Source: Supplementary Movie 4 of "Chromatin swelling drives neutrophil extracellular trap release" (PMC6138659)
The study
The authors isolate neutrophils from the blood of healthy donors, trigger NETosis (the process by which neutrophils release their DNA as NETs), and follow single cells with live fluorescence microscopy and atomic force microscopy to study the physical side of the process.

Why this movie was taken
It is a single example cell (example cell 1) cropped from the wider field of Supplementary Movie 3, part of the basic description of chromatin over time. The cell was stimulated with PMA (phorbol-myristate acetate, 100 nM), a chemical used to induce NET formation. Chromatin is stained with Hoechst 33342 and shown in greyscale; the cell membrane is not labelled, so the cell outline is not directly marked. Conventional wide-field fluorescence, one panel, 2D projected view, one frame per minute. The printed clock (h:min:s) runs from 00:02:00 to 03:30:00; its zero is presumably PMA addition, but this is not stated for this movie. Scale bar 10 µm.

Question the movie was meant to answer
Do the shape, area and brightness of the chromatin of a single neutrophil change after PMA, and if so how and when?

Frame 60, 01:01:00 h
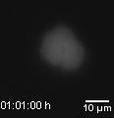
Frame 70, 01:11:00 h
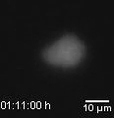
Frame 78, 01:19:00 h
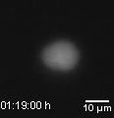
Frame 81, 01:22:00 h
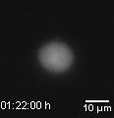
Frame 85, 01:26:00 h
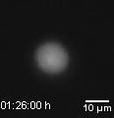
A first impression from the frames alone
The burst is aimed back along the path of cell retraction, and the cloud re-centres near the pre-rounding position. Seen: by eye from the contact sheets, rounding moves the chromatin centre by roughly 6 µm between 61 and 86 min. In the burst at 87-88 min the two flanks that advance lie on the side the body had moved away from, and the centre shifts back by roughly 4 µm, almost antiparallel to the earlier displacement. By the end the cloud is centred close to where the swollen nucleus sat before rounding. The notes describe the lopsided burst and the displacement separately but do not link them. Inference: the cortex or membrane may fail preferentially on the recently retracted, trailing side. Alternatively, chromatin may be drawn back along retraction fibres or an adhesive footprint left on the glass. A coincidence is quite possible in one cell.

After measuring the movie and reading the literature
DNA bursts out on the last-retracted side
When a PMA-treated neutrophil rounds up and bursts, its DNA usually spills towards the side the cell has just pulled in, so the cloud moves part of the way back to where the nucleus was; the paper had already shown this rupture-side rule with labelled membranes.

What could not be tested comes first. The idea that an adhesive footprint or fibres pull the chromatin back needs cells that move without adhering, and the passivated-surface cells hardly moved before bursting. The membrane is unlabelled in this movie, so its opening is inferred.

After PMA this neutrophil's chromatin swells, then draws in to a bright ball before it bursts. The reader's claim is that the burst goes back the way the body came. In this cell it does: the centre moved about 5.8 µm while rounding and about 3.6 µm back in the burst, at roughly 170 degrees. The cloud ends about 2-3 µm from the old centre, so the return is partial.

One cell could be chance, so I tracked the wider field. Of 30 detected bursts 28 pointed backwards; the two exceptions barely shifted. With limits on movement that I chose, it was 24 of 24, median angle 161 degrees. Drift was subtracted and separate frames were used for the two vectors. Shuffling cells removed the effect, and non-burst times gave the opposite sign. The centre came closer to its old place in 26 of 27 cells. The burst is not a clean jet: in 6 of 24 cells a flank advanced as far as the vacated side or further. Smaller samples agree: 6 of 7 in Movie 17, 3 of 3 PMA cells in Movie 7, 5 of 5 rough angles in membrane-labelled Movie 1. One calcium-ionophore cell went the other way, at 76 degrees, so I claim adherent PMA cells only.

The best explanation is that the membrane opens near the pole that retracted last. The chromatin edge on the burst side had retracted faster in 27 of 28 bursts, and labelled cells release chromatin through one side of a persisting ring. Footprint pulling is not needed: the vacated area is covered no better than its best rotated copy, and two labelled cells released away from the main field of left-behind vesicles. It is not excluded.

The rule is in the source paper. Its text says cells rupture on the side of last retraction, and Fig. 6c-e measures faster retraction at the rupture pole in 17 cells. The other figures I opened show area, eccentricity, left-behind membrane and adhesion, not the centre's return. What remains new is that return, about half the earlier displacement, and the test on chromatin alone. Both largely follow from the published rule, so this is a confirmation, not a discovery.

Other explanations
(1) Chromatin drawn along retraction fibres or an adhesive footprint: about 10% as main cause, NOT excluded, because the needed test (adhesion-free cells that first displace, or a labelled footprint with burst angles) could not be run: PLL-g-PEG cells hardly moved before bursting. For: new chromatin covers 73% of the vacated footprint against 48% for rotated copies; membrane stays on the substrate. Against: the best rotated copy does as well (74%; observed at least equal in 12 of 24), and by eye at least two Movie 1 cells released away from the main vesicle field. (2) Coincidence in one cell: rejected by 28 of 30. (3) Stage drift: real but smooth; correction strengthens the result. (4) Shared-centroid artefact: rejected by separate frames, shuffles and pseudo-bursts. (5) Threshold artefact: half-max and 30% contours agree in the main movie. (6) Purely isotropic expansion: would not shift the centre; rejected for qualifying bursts. (7) Settling of a tilted ball onto the glass (about 10%): not separable in wide field.

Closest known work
Nearest: PMC6138659 (opened; the source). Same: rupture on the last-retracted, faster-moving pole, in 17 labelled cells. Left as new: the reversal measured from chromatin alone in wide field and the partial (about 48%) return of the centre. PMC10418979 (opened, passages): local 'shoot' through a membrane pore against 'cloud' release; nothing found on prior retraction direction. PMC6781793 (opened, passages): adhesion and elasticity affect NET formation; nothing found on rupture site. PMC7132277 could not be opened.

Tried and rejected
Uncorrected coordinates (23 of 25 over 90). Fixed last-20-min window (28 of 30; failures cells 11 and 33, with displacement 0.11 µm and burst shift 0.08 µm). Footprint rotation (does not separate footprint from direction). PLL-g-PEG panel as adhesion control: first run crashed, rerun had almost no displacement before the burst and one false early detection. LPS and CaI: too few bursts, one CaI cell against. Movie 1 ring mask breaks after rupture. Fig. 6e-style axis test: only loosely reproduced (15 of 24 within 45 degrees).

